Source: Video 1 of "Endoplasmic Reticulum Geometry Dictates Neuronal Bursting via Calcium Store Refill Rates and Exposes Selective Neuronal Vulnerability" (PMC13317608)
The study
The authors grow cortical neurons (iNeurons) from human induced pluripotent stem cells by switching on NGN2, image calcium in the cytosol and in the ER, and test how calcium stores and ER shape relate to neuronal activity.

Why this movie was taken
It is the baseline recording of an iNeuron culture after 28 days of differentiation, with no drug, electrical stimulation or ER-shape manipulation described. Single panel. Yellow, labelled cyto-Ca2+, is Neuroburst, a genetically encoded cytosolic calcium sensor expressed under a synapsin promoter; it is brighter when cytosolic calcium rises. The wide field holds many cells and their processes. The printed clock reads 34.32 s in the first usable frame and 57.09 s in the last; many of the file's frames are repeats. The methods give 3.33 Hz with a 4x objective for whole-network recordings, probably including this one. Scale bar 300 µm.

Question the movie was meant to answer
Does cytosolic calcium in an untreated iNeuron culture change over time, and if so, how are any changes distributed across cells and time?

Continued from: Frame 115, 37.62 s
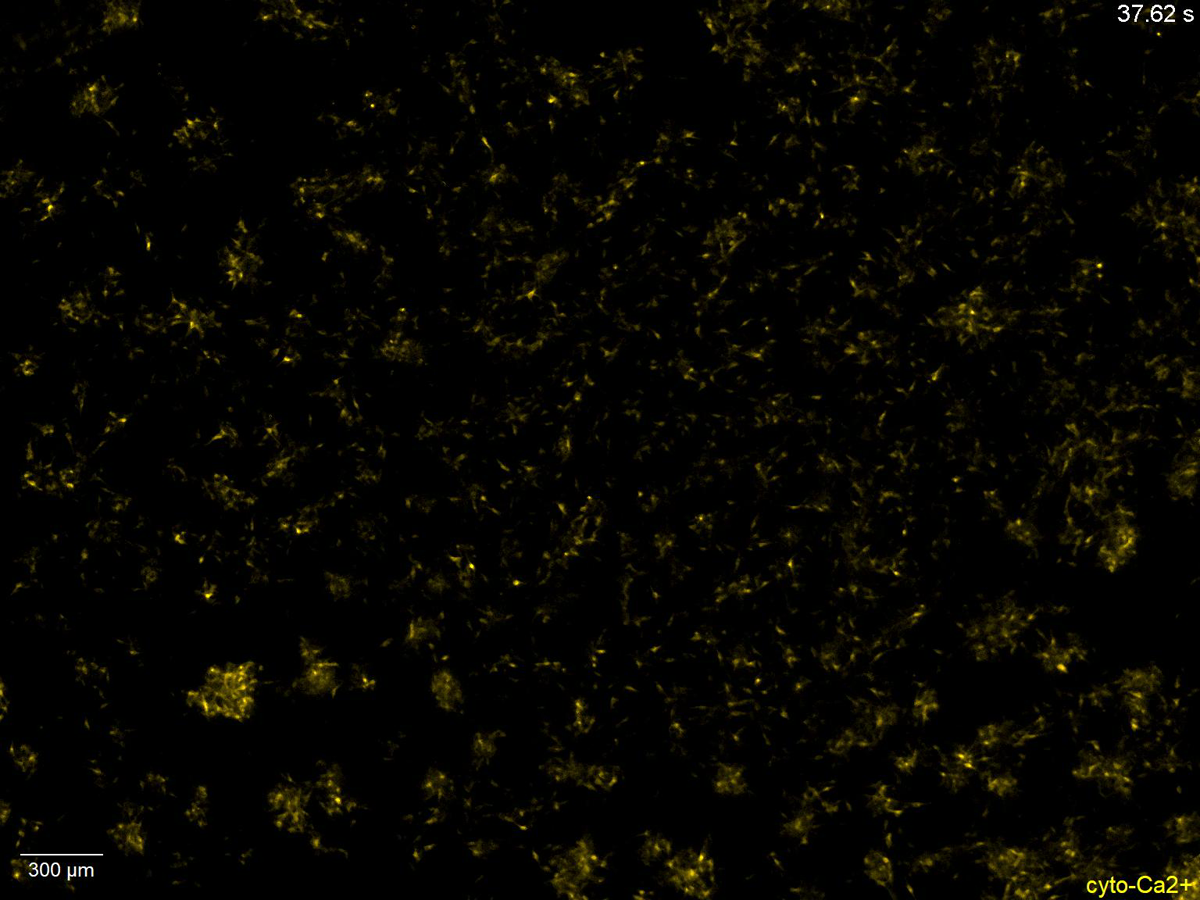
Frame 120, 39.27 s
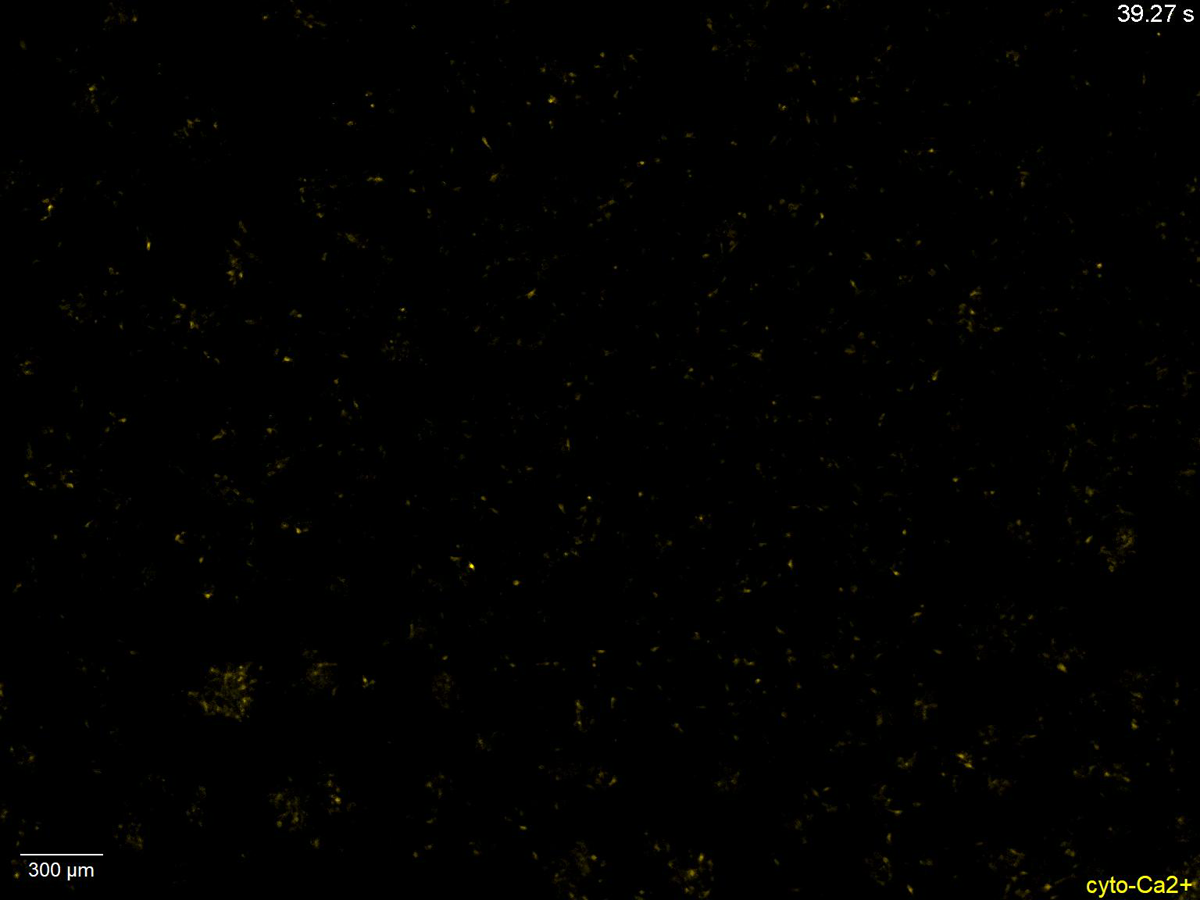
The neurons have now cleared most of the burst's calcium signal. Neuroburst falls at every sample over 1.65 seconds, in all regions and with no network rebound, until scattered cell bodies and faint cluster remnants are nearly all that remains. Each sample removes roughly a third of what is left, as expected if removal by pumps, exchangers and SERCA slows in proportion as calcium nears rest, although a dark display cutoff hides the last part of the decline in dim cells. A plateau is not yet evident.

The densest cluster has thinned to a loose group of separate profiles, and smaller rounded clusters beside it are almost gone, so much of the earlier cluster signal was burst calcium rather than fixed sensor brightness. One isolated cell body about 1 mm from the densest cluster loses only a few percent while its surroundings fall about sixfold. It may be spiking alone, clear calcium poorly, be clipped by the display, or carry more sensor; its nearly steady signal cannot separate these. Otherwise, recovery remains network-wide, four seconds after the burst's peak.

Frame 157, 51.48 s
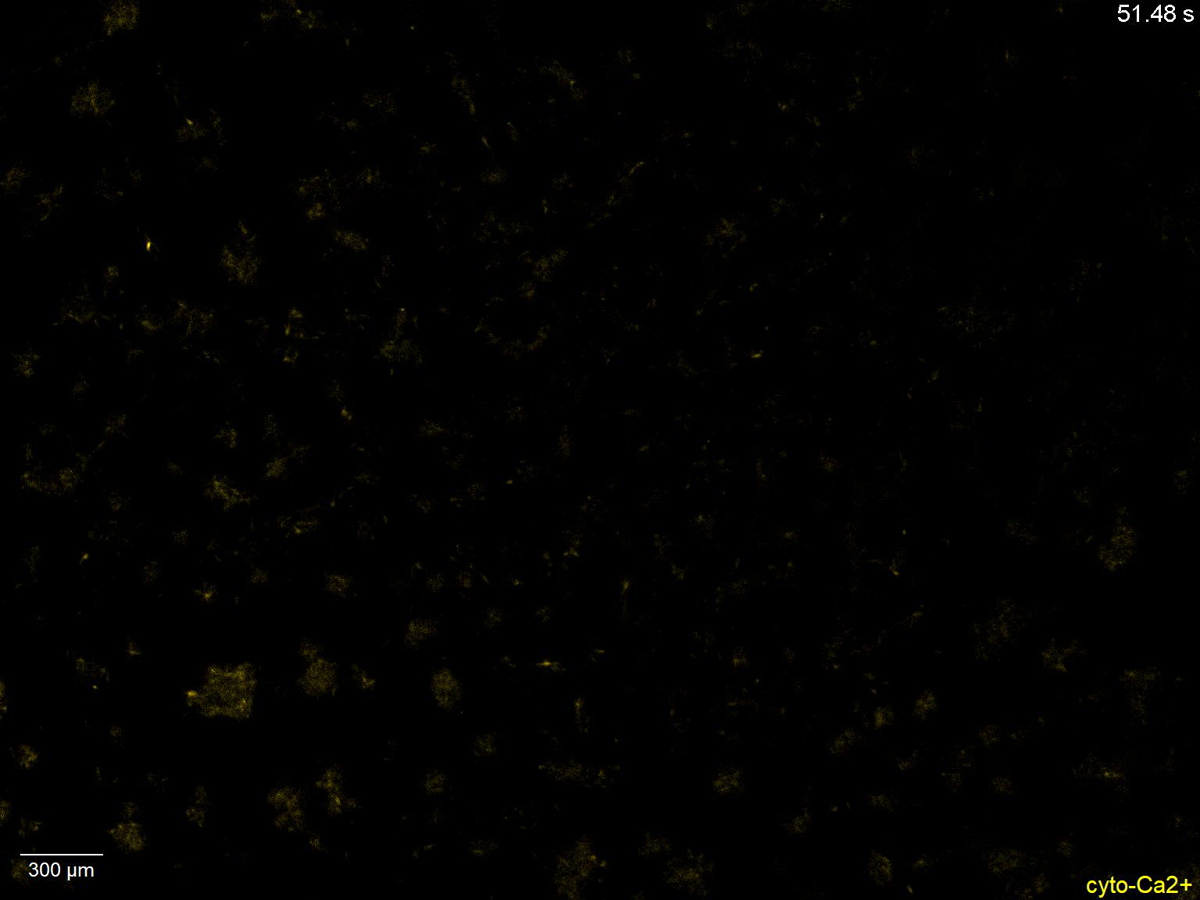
The network has passed through a genuine quiet period and is now being drawn into another burst. Neuroburst keeps falling after 39.27 s, reaches the display floor at about 44 s and stays there until about 49 s, with no network event anywhere in the gap. Synapses and membrane currents therefore had several seconds to recover while calcium in most cells was at or below what the display shows. The isolated cell body about 1 mm from the densest cluster decays smoothly to near darkness, so it was clearing slowly rather than carrying fixed extra brightness.

The quiet is not complete: a few neurons brighten and fade alone. Then, from about 49 s, at least a dozen scattered cell bodies, mostly in the more open, clustered part of the culture, load calcium ahead of everyone else. A lone cell in a gap between small clusters is the clearest: dark at 49.2 s, it has risen almost to its maximum by 51.48 s, and it also led the previous bursts. Such early cells resemble the burst leaders described in rat cortical cultures (PMC3704672), though leading does not prove that they trigger the rest.

At 51.48 s a faint, diffuse glow fills the densest cluster, its rounded neighbours and small clusters across much of the field. This probably marks fine neurites beginning to load as spikes are relayed through recovered synapses.

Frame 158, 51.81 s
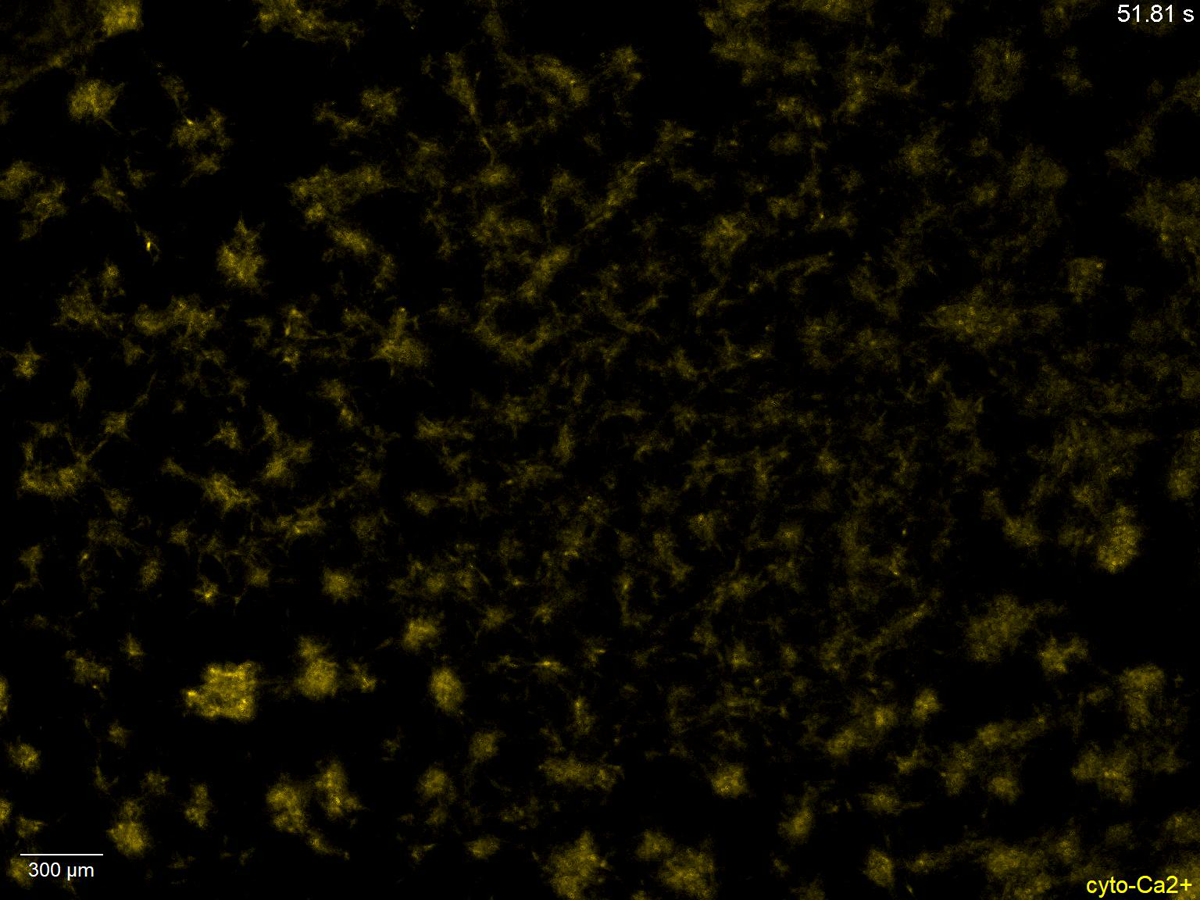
The network has started another burst, the second followed here and the third of the recording: cytosolic calcium rises within a third of a second in clusters and mesh across the whole field, so the faint glow of the previous sample was the onset of a burst rather than low-level activity between bursts. No drug or stimulus is described, so the neurons probably restarted themselves, with the scattered early cells and other chance spikes recruiting neighbours through recurrent excitation once synapses had recovered. Which of those early cells, if any, sets off the network cannot be identified from timing alone at this sampling rate.

Neuroburst rises mainly as a diffuse, fibrous haze, and the bridge from the densest cluster to its neighbour reappears. During the decay, calcium lingered in discrete cell bodies. This contrast supports neurites both filling and emptying faster, although haze from stacked cells would look similar.

About 18 seconds separate this rise from the previous one, with only single-cell events between them, so the interval is real rather than a gap in what was followed.

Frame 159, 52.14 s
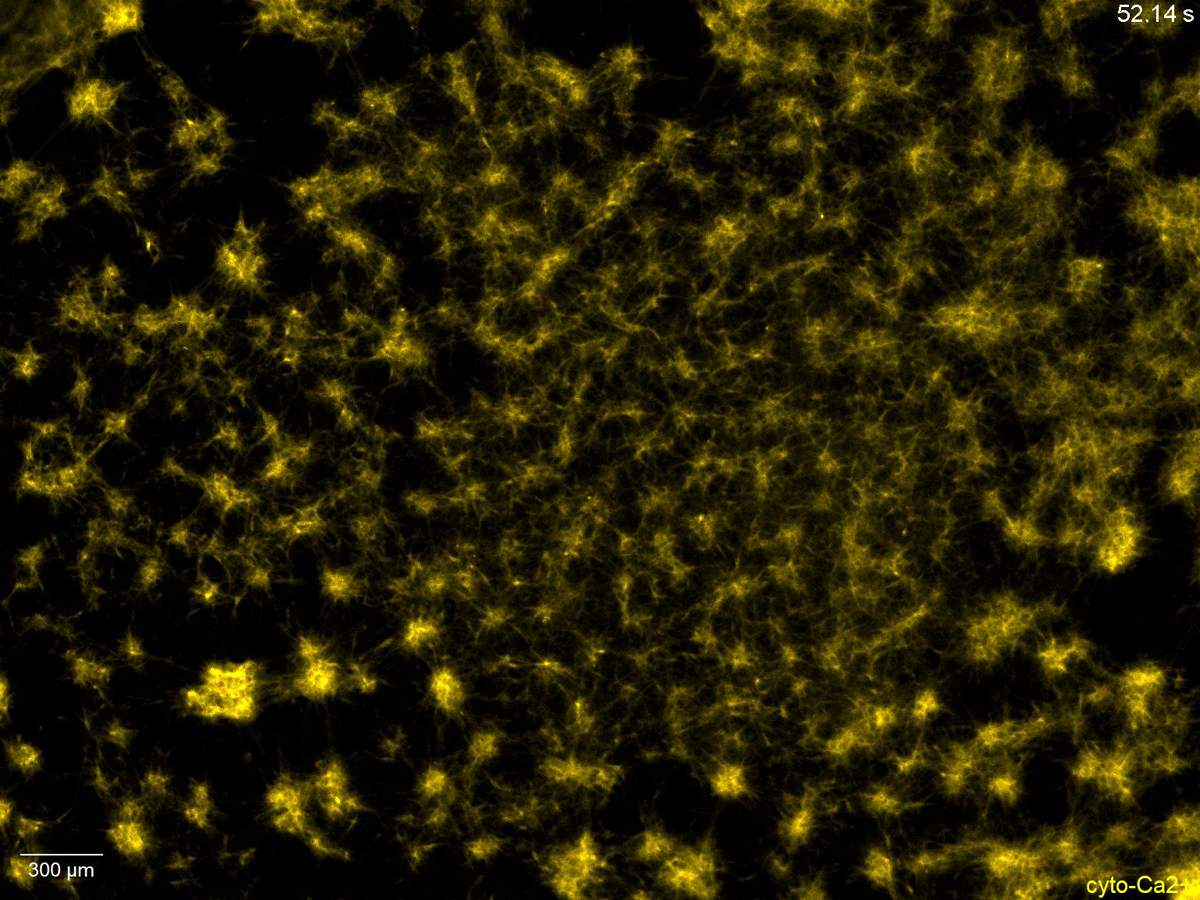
The second burst is now in its steep phase: Neuroburst rises far more over this third of a second than over the previous one, in clusters and mesh across the whole field. Such acceleration fits recurrent excitation, with each firing neuron recruiting others and adding spikes and calcium entry, though sensor nonlinearity and the dark display cutoff probably exaggerate it. No front is visible, so any spread is finished within a sample or two.

Neurites carry most of this rise. They have refilled into a nearly continuous web, and fine processes are reappearing at the edges of nearly cell-free gaps. Within clusters, bright strands surround many small dark holes of roughly cell-body size. In the densest cluster the holes lie where darker gaps showed during the previous decay, so they are probably fixed sensor-poor nuclei, unlabelled cells or gaps rather than cell bodies waiting to fill.

The lone cell that led the burst, in a gap between small clusters, gains only a little more as its neighbours catch up. It is close to its own maximum, and near the display limit, because it had loaded before them; it takes part in the network event but enters it early.

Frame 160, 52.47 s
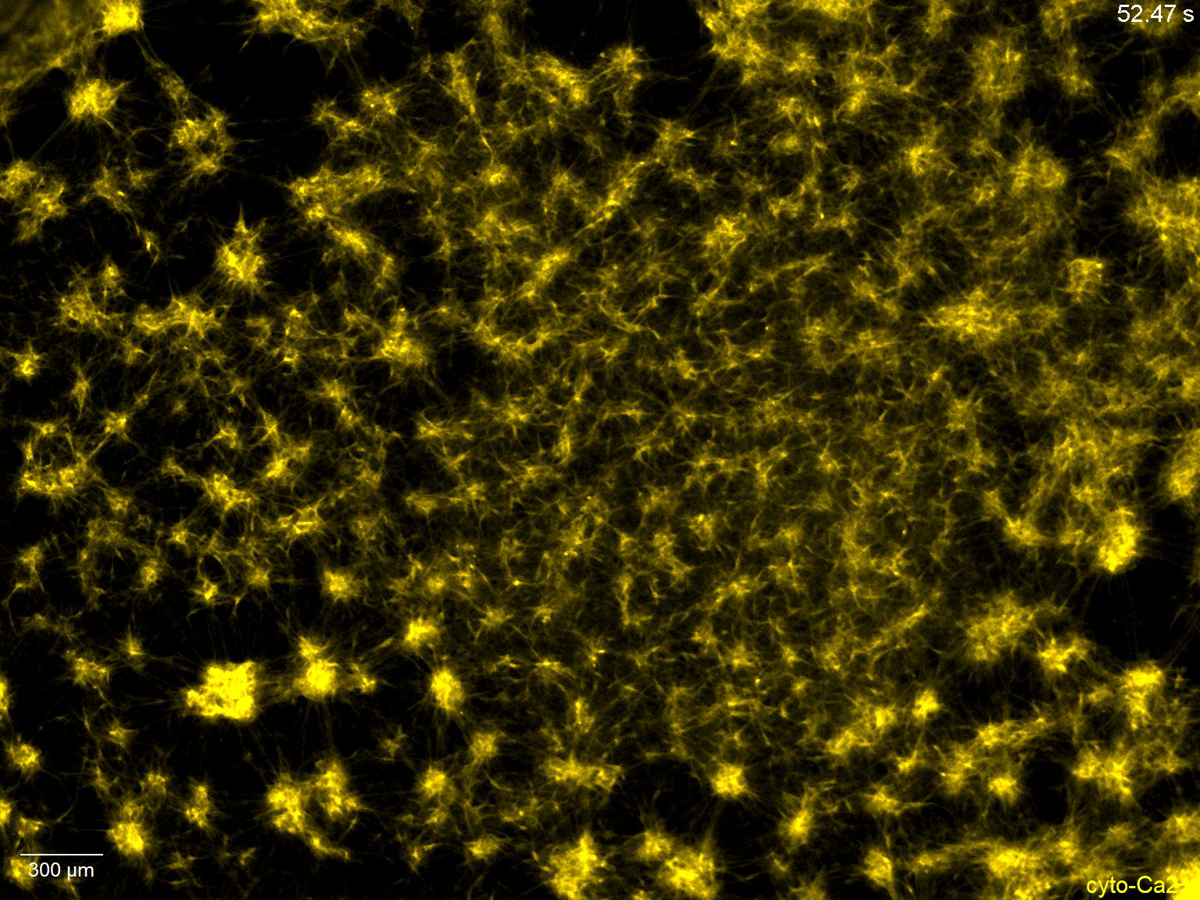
The second burst is still building: neurons in clusters, mesh and bridging processes all gain cytosolic calcium again, so entry during repeated spiking probably still outpaces removal, with sensor lag adding some of the climb. The rise has now continued for about a second, from the faint onset at 51.48 s. Recruitment and sustained firing therefore take several samples, as in the previous burst, whose fall to a tenth of its peak then took roughly twice as long as its rise.

Fine, straight processes, probably axon bundles, now show faintly across the nearly cell-free gaps, fanning from peripheral clusters and around the densest cluster. Calcium is thus rising along the routes that could relay spikes between clusters. In the densest cluster, many small dark holes have closed, but about half of that cluster is now at the display limit, so clipping and overlying glow probably hide the holes and say little about cell bodies catching up. The same network structures are engaged as in the previous burst, suggesting a repeating, whole-network event.

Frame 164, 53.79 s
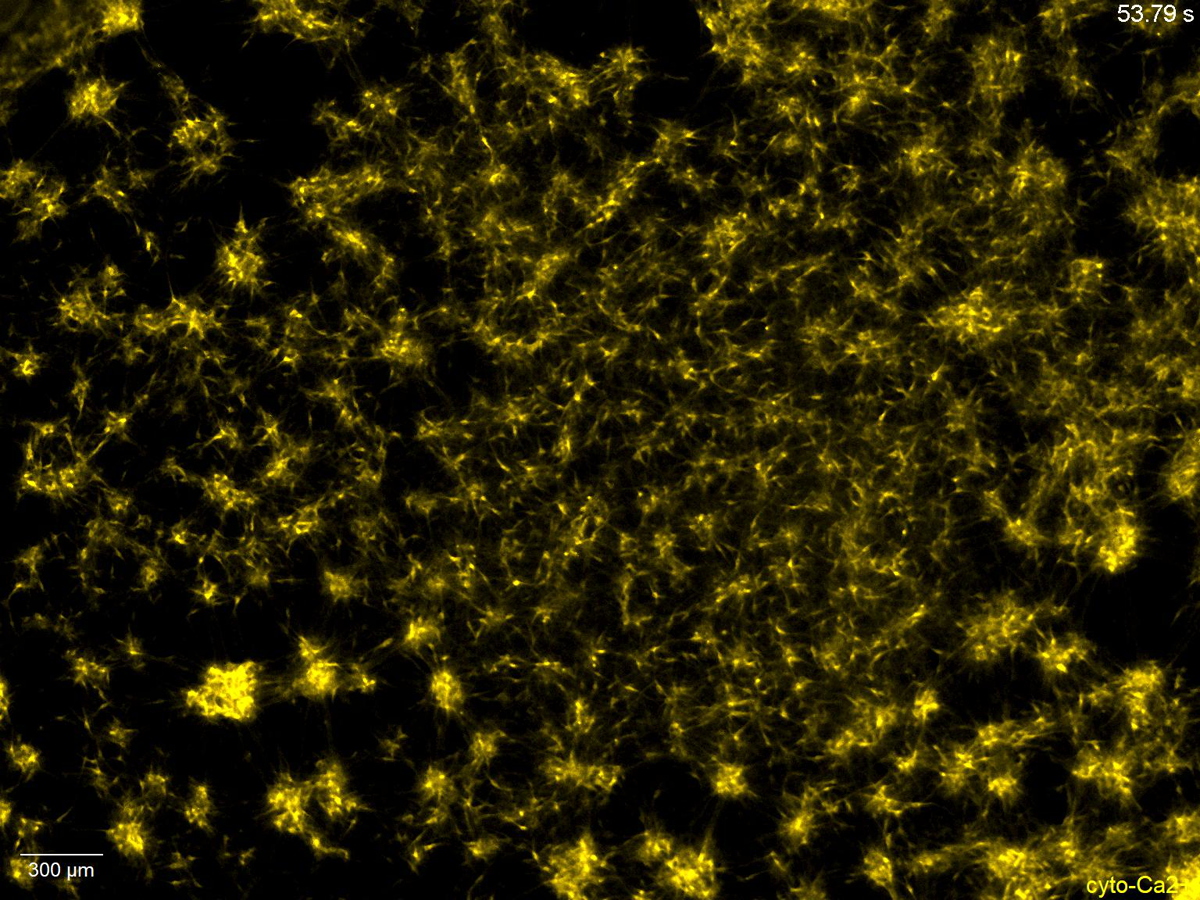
The second burst peaks and tips into recovery within this interval. Neuroburst is highest around 52.8 to 53.1 s, about 1.3 to 1.6 s after the faint onset, then falls across the whole field by 53.79 s. Spiking has probably slackened nearly everywhere within a sample or two, so SERCA, pumps and exchangers now outpace entry.

The compartments turn over in sequence. The diffuse neurite haze thins first, while the densest cluster is still at its most solid and small bright profiles, probably cell bodies and proximal neurites, stand out more sharply in the mesh. By the end, the fine processes fanning across the cell-free gaps have largely dropped out and dark holes are reopening in that cluster. This supports cell bodies lagging behind neurites, although clipping could hold the cluster artificially bright.

The first burst also turned from high calcium to shared decline within about a second, so these look like repeats of one stereotyped network event, roughly 18 seconds apart at their peaks.

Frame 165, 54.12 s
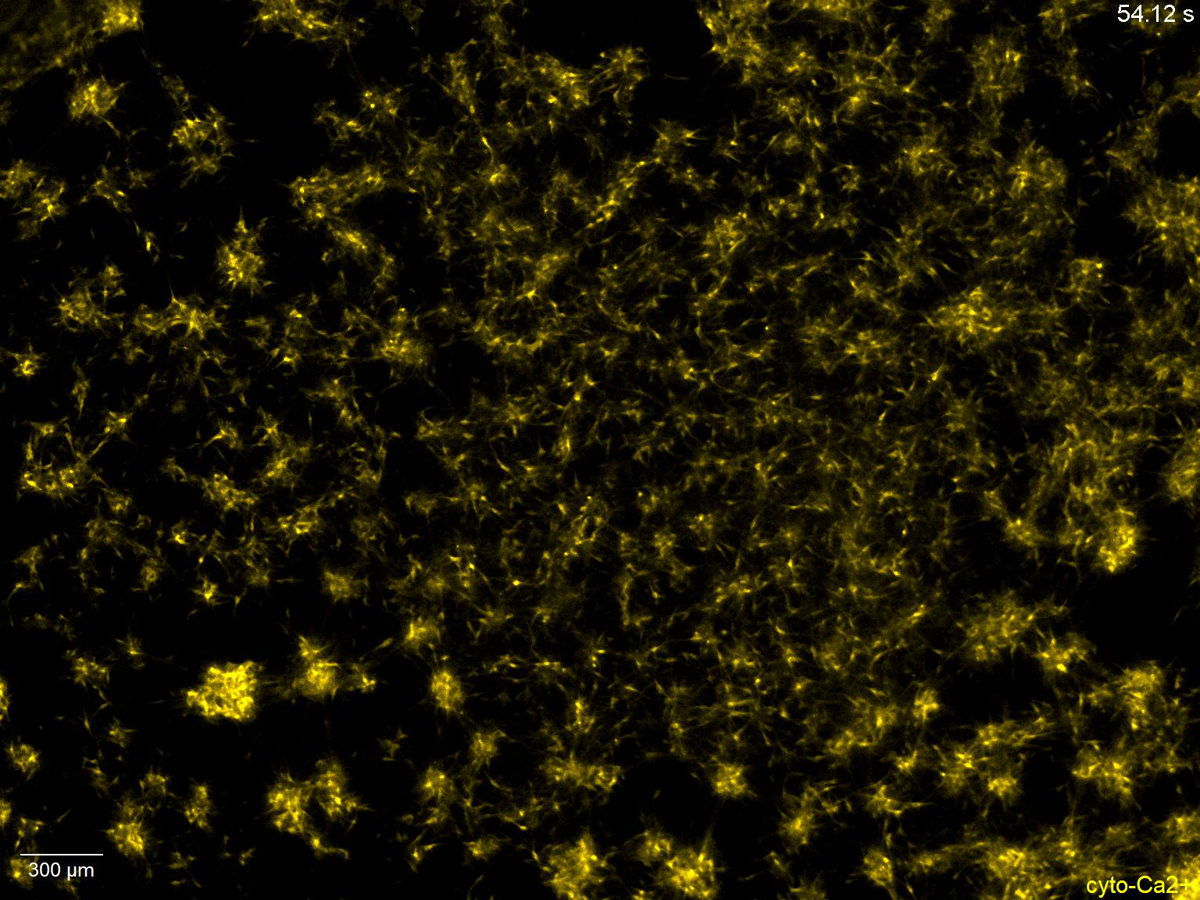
The neurons are clearing the second burst's calcium together. Neuroburst falls another step in clusters, mesh and processes, with no cell or group visibly rebounding, so removal still outpaces entry about a second after the peak. The thin processes around the densest cluster are nearly lost and its bridge to the neighbouring cluster is fainter, while compact clusters and short, thick profiles persist, as in the first recovery. That repeat suggests the decay is set by each cell's own clearance and geometry, plus sensor kinetics, rather than by how a particular burst began.

In the densest cluster, dark holes reopen between strands that are still bright, in much the same pattern as during the rise. Cell bodies that filled late should now hold calcium longer than the strands and stand out as bright spots, so holes in both phases are more probably sensor-poor nuclei, unlabelled cells or gaps, hidden near the peak by glow and clipping.

